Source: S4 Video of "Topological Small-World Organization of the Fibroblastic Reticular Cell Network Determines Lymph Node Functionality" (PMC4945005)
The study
The authors map the FRC network of the lymph node T cell zone with graph theory. They then use Ccl19-idtr mice, in which diphtheria toxin (DT) kills CCL19-expressing FRCs, to test how graded FRC loss bears on lymph node function.

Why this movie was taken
It belongs to the T cell migration tests. A Ccl19-idtr mouse received 8 ng/g DT, the highest dose, 5 and 3 days before transfer of dye-labelled TCR-transgenic (P14) T cells. The surgically exposed popliteal node was filmed in the living mouse by two-photon microscopy 3-24 h after transfer. Single panel, 3-D reconstruction: T cells cyan; high endothelial venules grey (injected Meca79 antibody). FRCs are not displayed. Coloured lines are T cell tracks, coloured by imaging time (colour bar and clock lower right). Volume 200 x 200 x 64 µm, one frame per 20 s, about 30 min. Scale bar 20 µm. A PBS-treated control is a separate movie.

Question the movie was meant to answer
How do transferred T cells move in the T cell zone of a lymph node after DT treatment aimed at FRCs?

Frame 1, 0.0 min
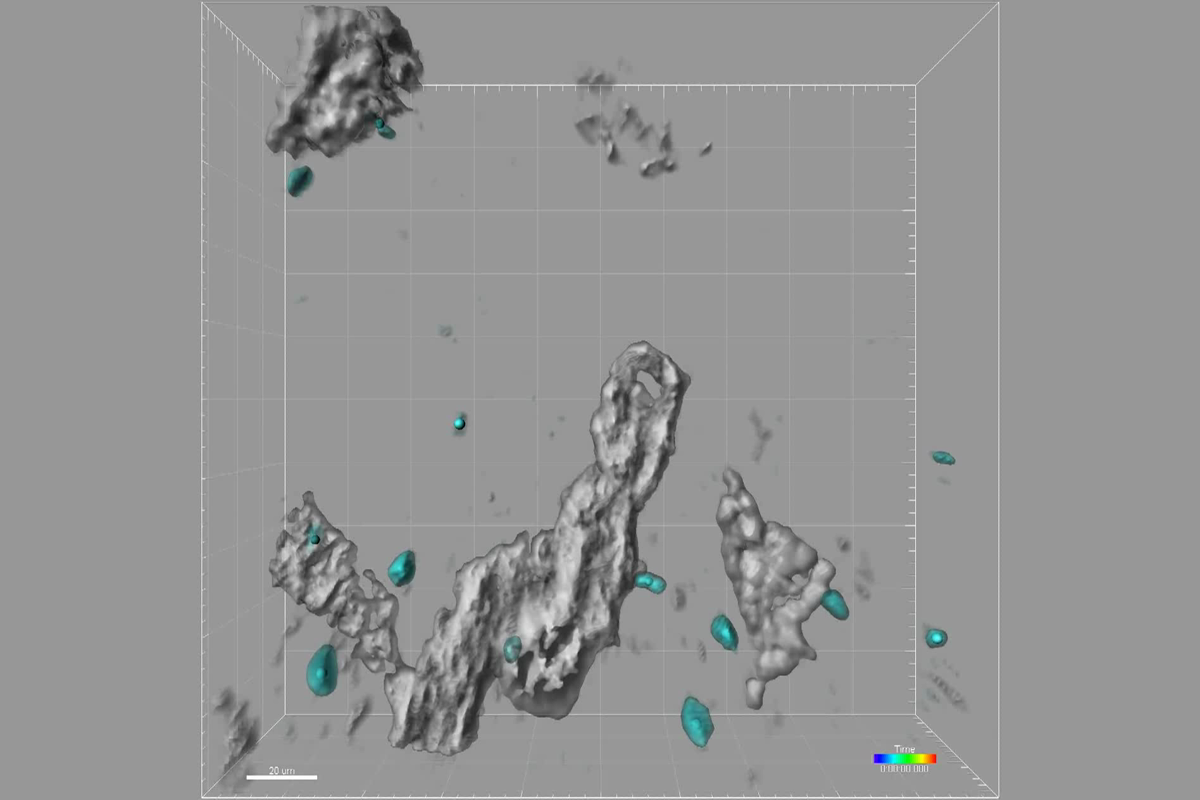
A lymph node T cell zone is a traffic space built on fibroblastic reticular cells (FRCs). In intact nodes, T cells leave the blood through high endothelial venules (HEVs), where L-selectin binds the PNAd sugars that Meca79 recognises. They then crawl amoeboid-fashion, typically at 10-15 µm/min with frequent turns. FRCs supply the CCR7 ligands CCL19 and CCL21 that promote this motility, and their network gives the cells a scaffold to follow as they scan dendritic cells. DT has been used here to kill CCL19-expressing FRCs, so the test is whether T cells still move quickly and explore widely. The FRCs are not displayed, so their loss is inferred from the treatment.

The HEVs still carry Meca79-accessible PNAd along thick, branching segments, so these entry vessels persist after DT. Only about a dozen transferred T cells are present, several beside or overlying venules; these may be recent arrivals, though projection could place them there. Sparse cells could reflect poor entry or retention, or simply the number transferred and the region chosen. Most are compact or ovoid and a few are elongated, but one time point cannot tell crawling from arrest. No track has accumulated yet, so motility is still unknown.

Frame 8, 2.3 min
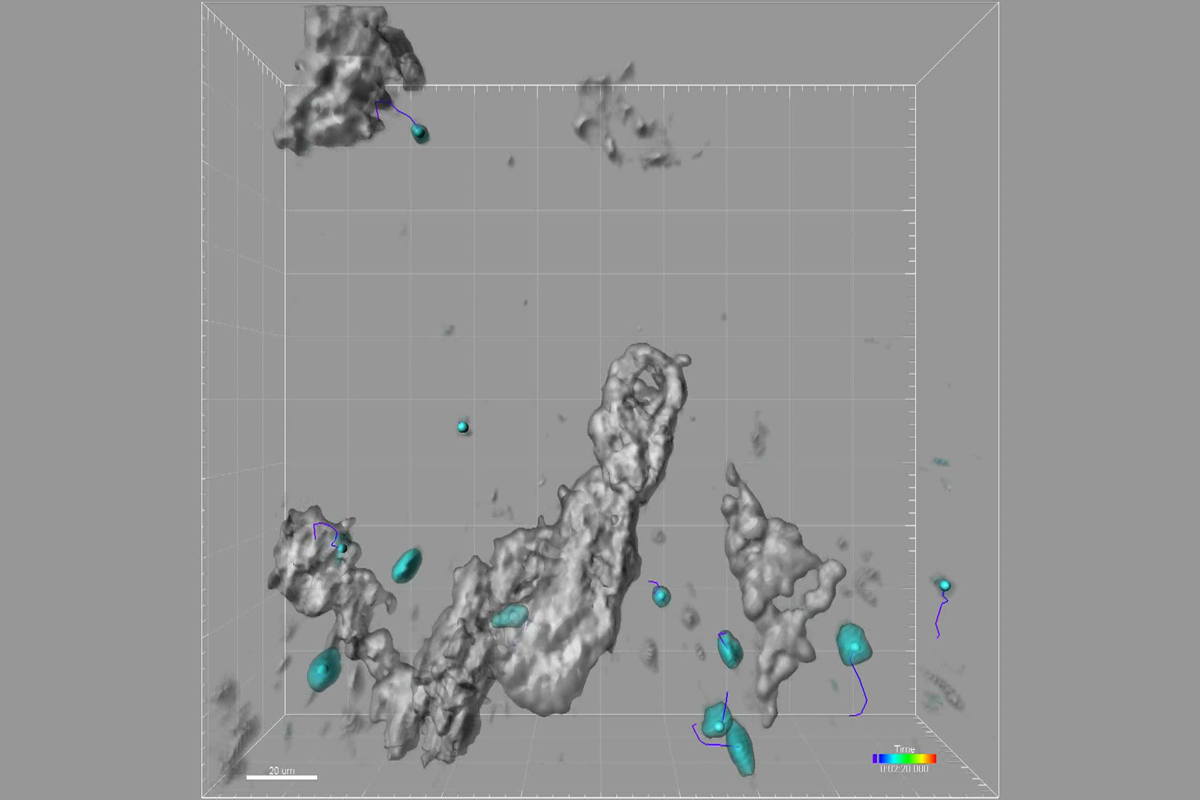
The T cells can still crawl after DT, but unevenly. Beside the right-hand venule, one that came into view early has travelled about 20 µm in two minutes, near 10 µm/min and so within the intact-node range. Another leaves the edge of the upper venule at a similar pace, while one overlying the left venule hooks back on itself. Several others barely move: two by the left venule and the tiny one in open parenchyma stay put, and a pair between the central and right venules shift only a few micrometres.

So some cells retain a working actomyosin motor. Probably some chemokine or substrate support survives too, though FRC coverage here is unseen. The slow cells may lack such cues, or may simply be pausing, as T cells normally do.

Two cells near the lower edge end up side by side after converging, which may be chance. Others enter or leave view, probably crossing the volume's limits; none is clearly seen crossing an HEV wall.

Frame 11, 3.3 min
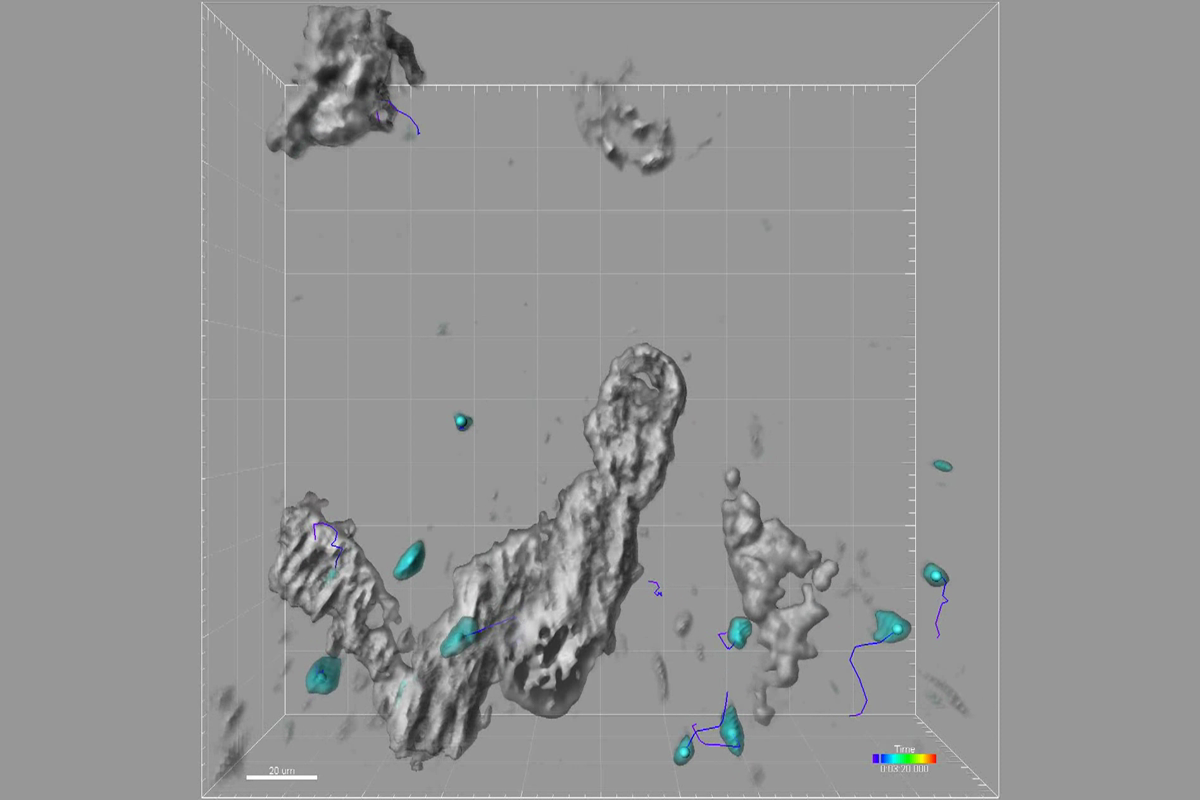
The T cells are switching between crawling, turning and pausing, so at least some of the slow ones were pausing rather than disabled. One of the formerly slow pair between the central and right venules has now moved about 6 µm. The cell overlying the central HEV covers roughly 15 µm in this minute in uneven steps, rounding up and then elongating again. This fits amoeboid cycles of protrusion and contraction, though projection cannot show whether it is on, in or merely near the vessel. By the right venule, another cell turns sharply and heads away from the vessel at about 10–12 µm/min, broadening as it goes.

The two cells that had met near the lower edge separate almost at once, so their contact was brief. In contrast, the two beside the left venule still barely shift. Two other cells fade out, probably leaving the imaged depth. The gap that opens in the central HEV is likely a surface-threshold effect, not vessel damage.

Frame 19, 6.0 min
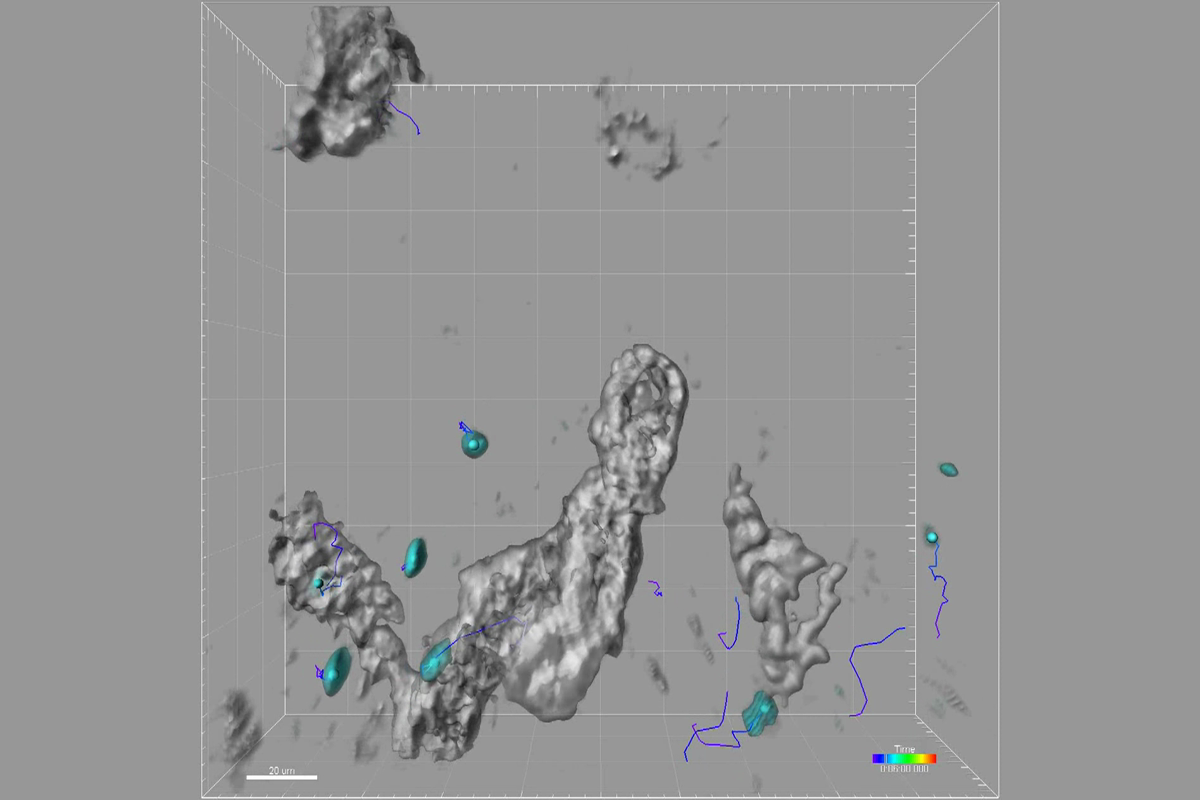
Most of the T cells still in view now travel poorly, although their short crawling bursts show that the motor works. The cell over the central HEV goes on for about 13 µm in a minute, then stalls for nearly two. The right-edge and lower cells net only about 8–10 µm in 2.7 min, well below intact-node speeds, though movement in depth is under-read.

The two cells beside the left venule remain elongated while barely shifting, so they hold an asymmetric shape without translocating. Weak CCR7 signalling or missing FRC scaffold could explain this, as could a long contact with an unlabelled dendritic cell. The open-parenchyma cell jitters before shifting several micrometres; its changing size probably means it straddles the volume's limit.

The cell by the right venule follows the vessel's edge for about 10 µm, then disappears, as does the faster cell that had turned away. Such exits bias what remains toward slow cells. The central HEV gap has closed, supporting a threshold effect.

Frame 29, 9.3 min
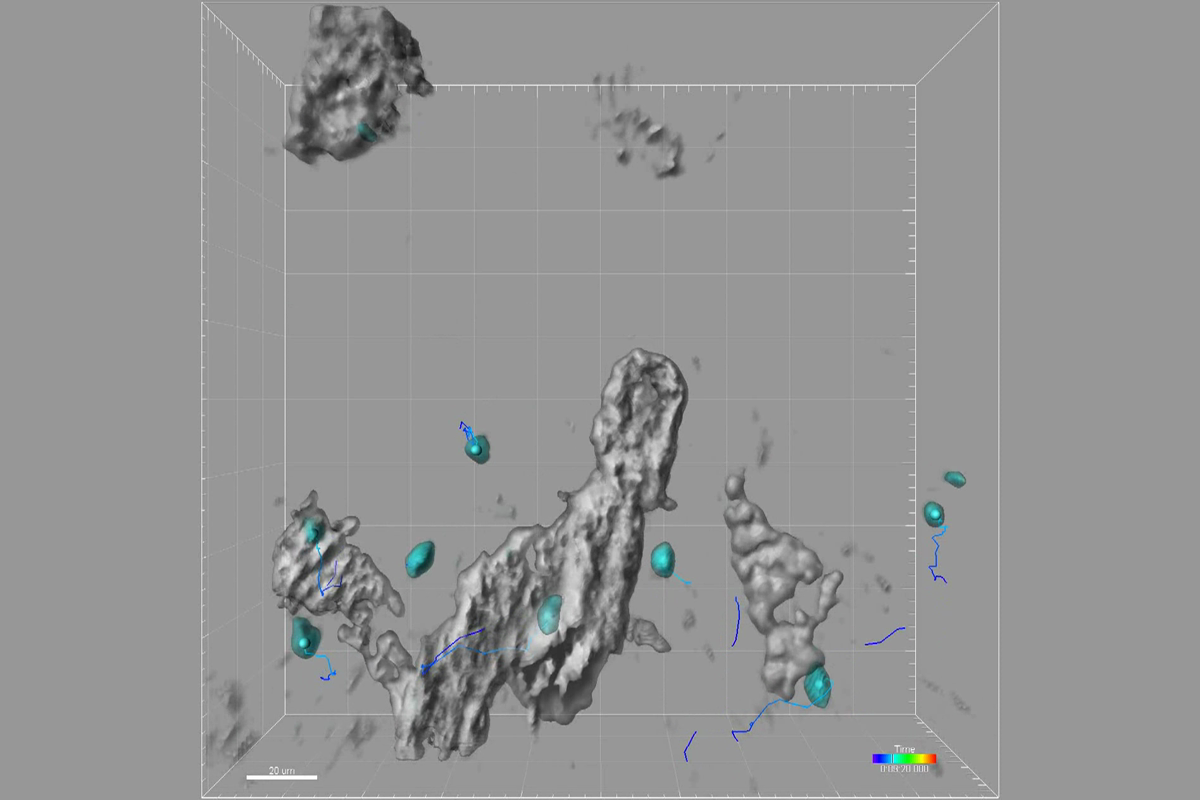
Several stalled T cells start crawling again, so a lasting loss of motility does not explain most of the pauses. The cell over the central HEV rounds up and reverses, covering roughly 30 µm by 8.3 min, at least 12 µm/min, before stalling again. It probably repolarised, building a new front and moving its myosin-rich rear. Because it heads back close to its earlier route, this run adds little new territory. The cell over the left venule also doubles back, more slowly.

The cell at the lower end of the right venule elongates as it advances about 20 µm, then stops and becomes more compact. One of the two long-stalled cells beside the left venule sets off after 7 min, at about 5 µm/min; its neighbour stays put, and the open-parenchyma cell only jitters. This weakens any single tissue-wide cause and favours local cues, brief contacts or ordinary pausing.

A cell grows from a speck into view between the central and right venules, probably entering the imaged depth rather than leaving an HEV. Older track segments now disappear, so short tracks understate total travel.

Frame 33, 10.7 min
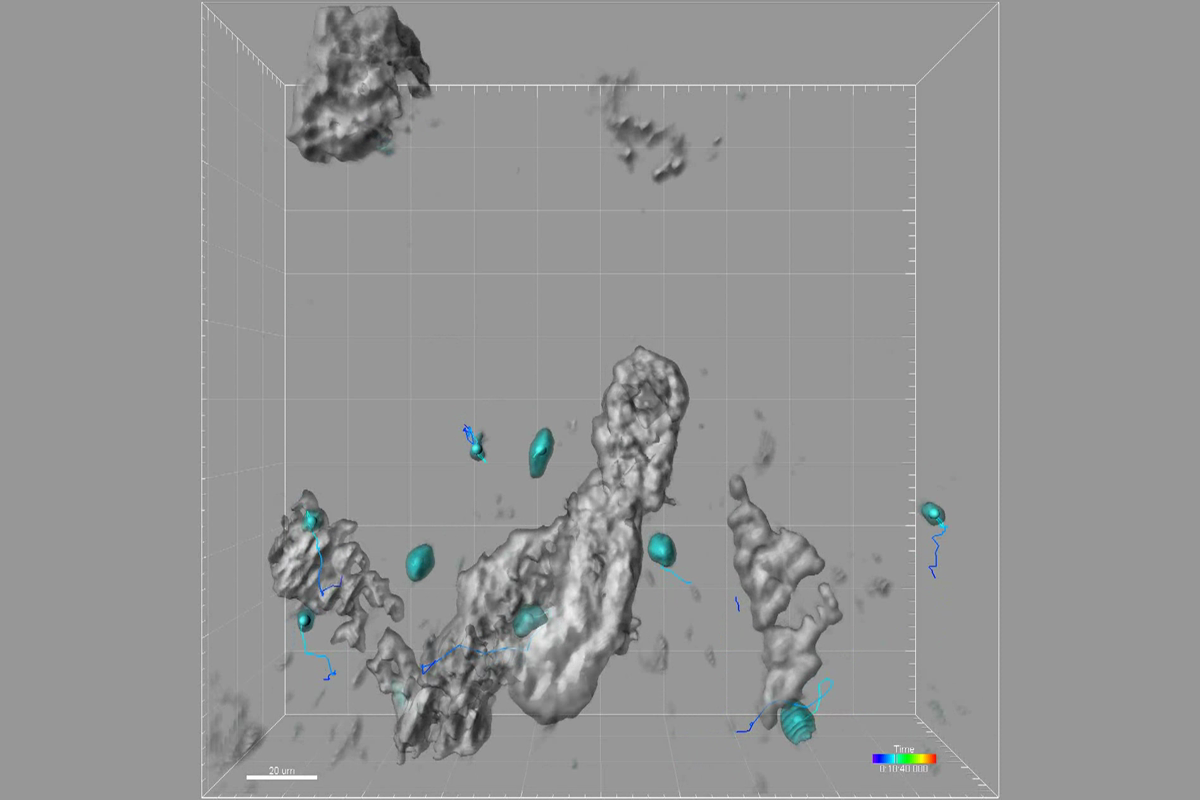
The T cells are mostly changing direction rather than covering new ground. The cell at the lower end of the right venule ends its pause with a hairpin turn, moving back about 10–12 µm in roughly a minute and becoming rounder as it does. The cell over the central HEV shortens, extends a protrusion toward the left venule by 10.3 min, and its body follows, netting about 6 µm. That order suggests a new actin-rich front formed before the rear was pulled along. Both cells can therefore crawl, but their persistence is low. Patchy chemokine or lost FRC guidance could explain this, though intact-node T cells also turn often.

Beside the left venule, the restarted cell creeps about 5 µm while shrinking, probably leaving the imaged depth, and its neighbour still only wobbles in place. A new cell grows and elongates in open parenchyma, away from any HEV wall, so it more likely entered from another depth than from blood.

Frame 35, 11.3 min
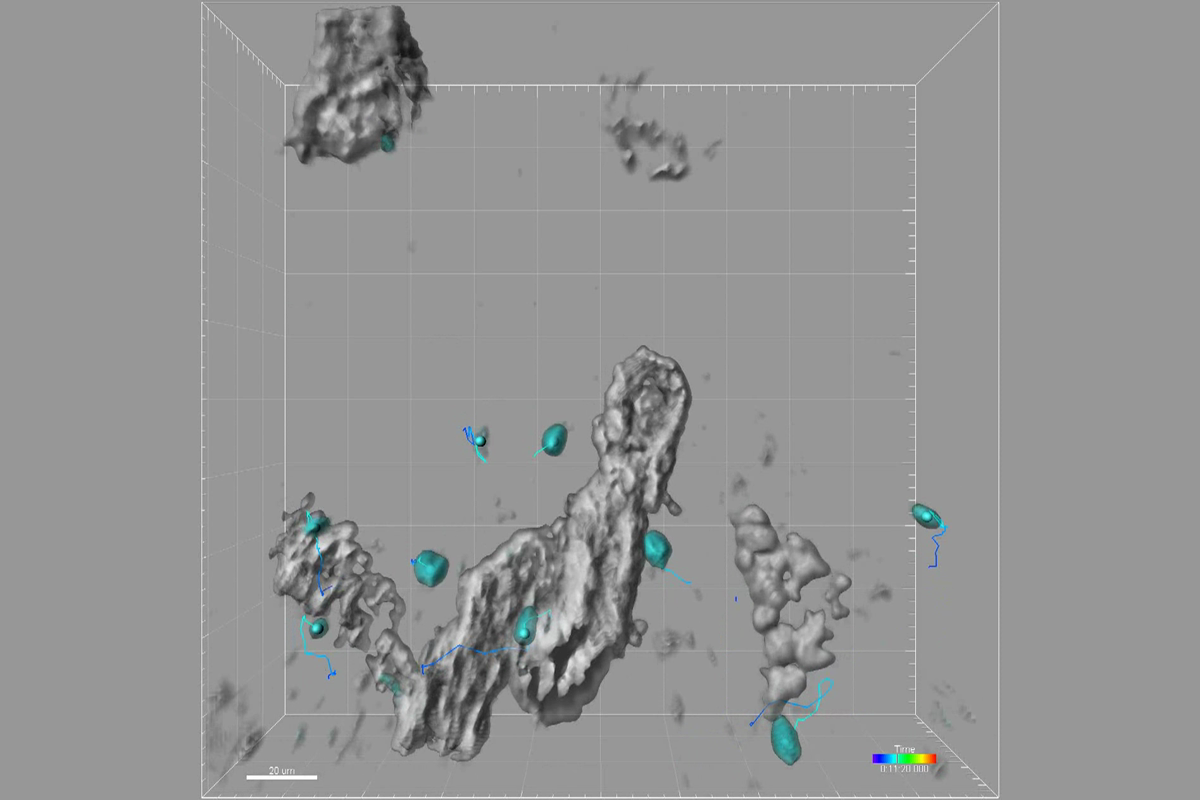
The T cells now mostly reshape and reorient, and only a few turn that into travel. The cell at the lower end of the right venule follows through on its hairpin turn, elongating as it moves about 6 µm past the vessel tip, near 9 µm/min. The newcomer in open parenchyma shifts about 5 µm toward the central HEV while becoming more compact. The long-stalled cell between the left and central venules becomes angular, then moves about 4 µm, so it too was not permanently arrested.

The cell over the central HEV instead narrows along a new axis and shifts only about 2 µm. Its cortex is evidently active, but the new shape has yet to produce travel; weak adhesion or guidance, or ordinary pausing, could explain that.

The creeping cell beside the left venule vanishes briefly, then reappears about 4 µm away, so it probably skims the imaged depth limit rather than having left. The reopened HEV gap again looks like a threshold effect.

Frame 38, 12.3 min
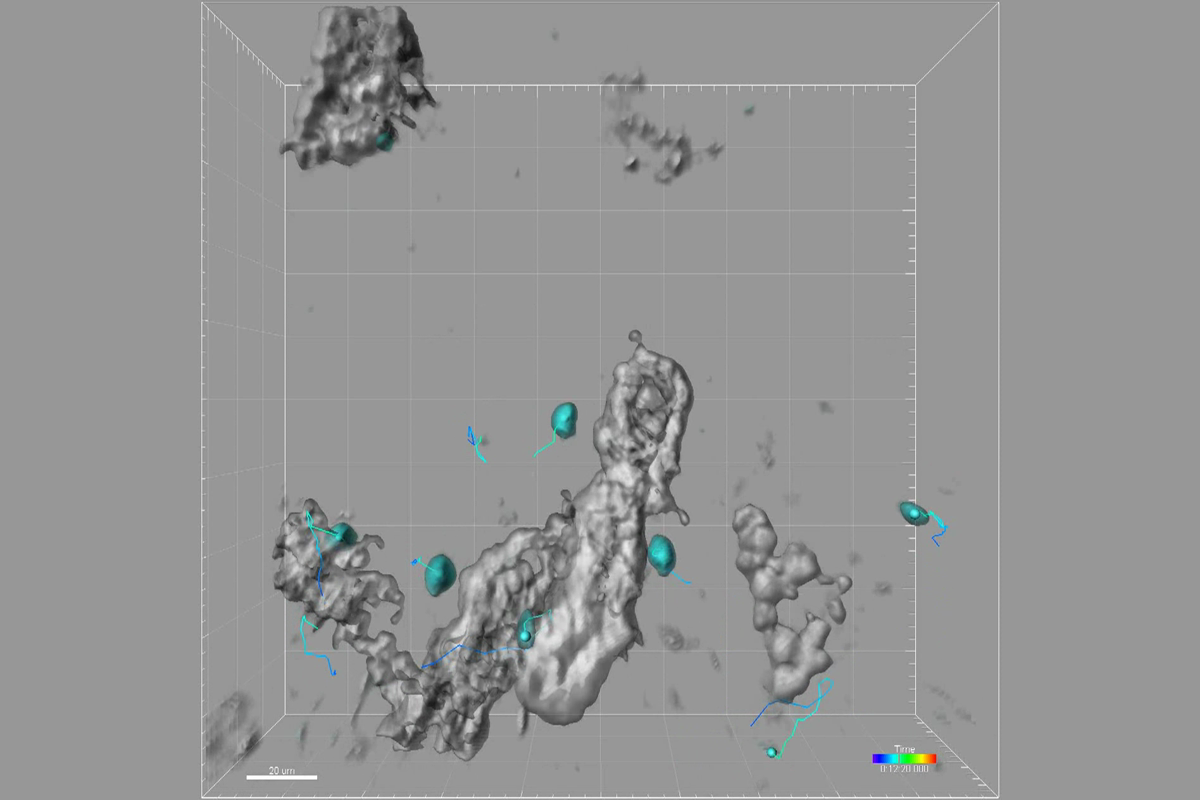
The T cells still move in short bursts broken by pauses. The one over the left venule makes the clearest: it turns sharply off its earlier path, stretches and shifts about 7 µm in 20 s (near 20 µm/min), then rounds up and stays put for 40 s. So it can reach intact-node peak speed but does not sustain it here. Loss of FRC-derived CCL19/CCL21 or of the scaffold could cut such runs short, though normal crawling also pulses.

The newcomer in open parenchyma broadens, becomes lobed and compacts while netting about 6 µm, probably by extending and retracting competing protrusions. The right-edge cell and the one between the left and central venules gain only 3–4 µm, and the cell over the central HEV hardly moves.

The cell below the right venule advances about 5 µm, then shrinks to a speck within 20 s, so it probably left the imaged depth. The creeping cell beside the left venule and the jittery open-parenchyma cell also drop from view, again limiting what their tracks can tell us.

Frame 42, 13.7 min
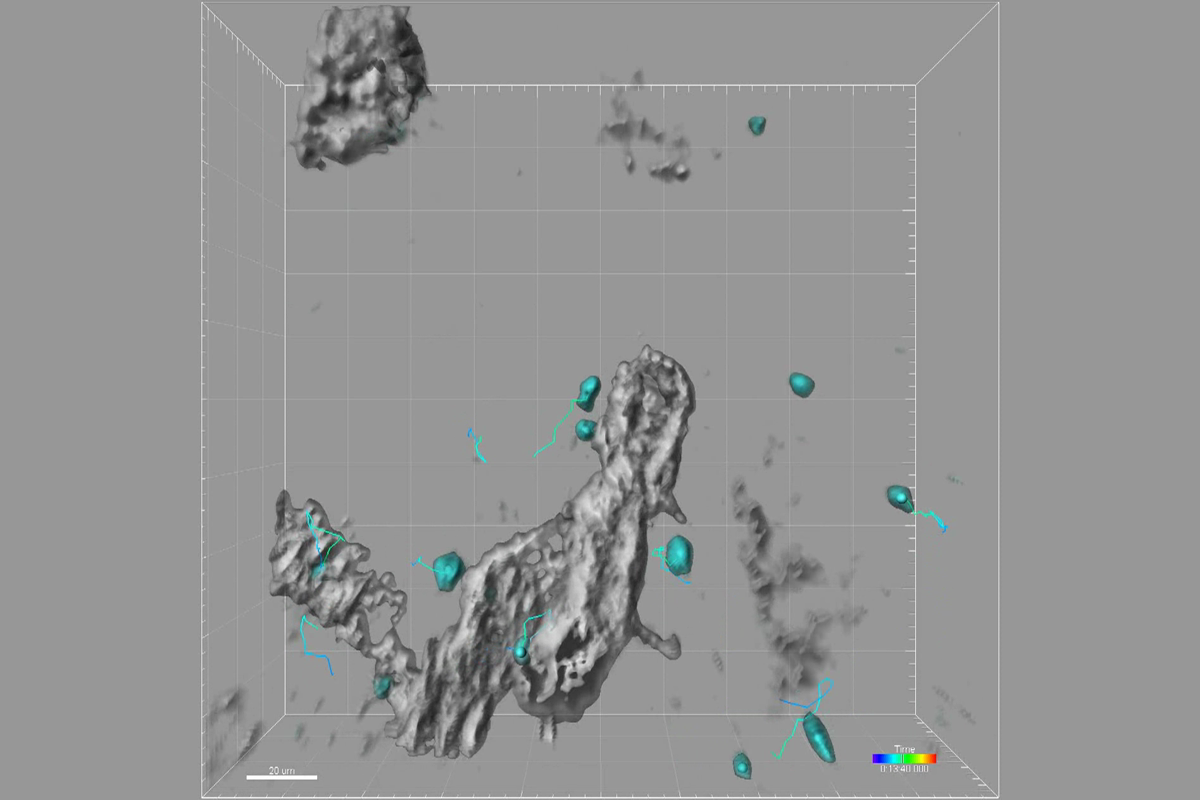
The T cells keep crawling, but mostly at modest speed and with little net gain. The newcomer in open parenchyma is the most persistent: it follows a fairly straight path toward the upper central HEV, about 10 µm at 7–8 µm/min. The cell over the left venule waits, then doubles back about 10 µm and fades into the venule's outline. The one beside the central HEV turns away from the vessel, netting about 5 µm, while the cell over that HEV creeps about 4 µm.

A small cell emerges at the upper central HEV's wall and separates slightly from it, the best candidate yet for a blood-to-node exit. It could equally have crawled out from behind the vessel.

Several other cells appear without travelling far in view, including an elongated one below the right venule. The second one nearby may be the cell that recently vanished there. The right venule's surface also abruptly thins, so a shift in imaged depth or rendering may explain some arrivals better than recruitment.

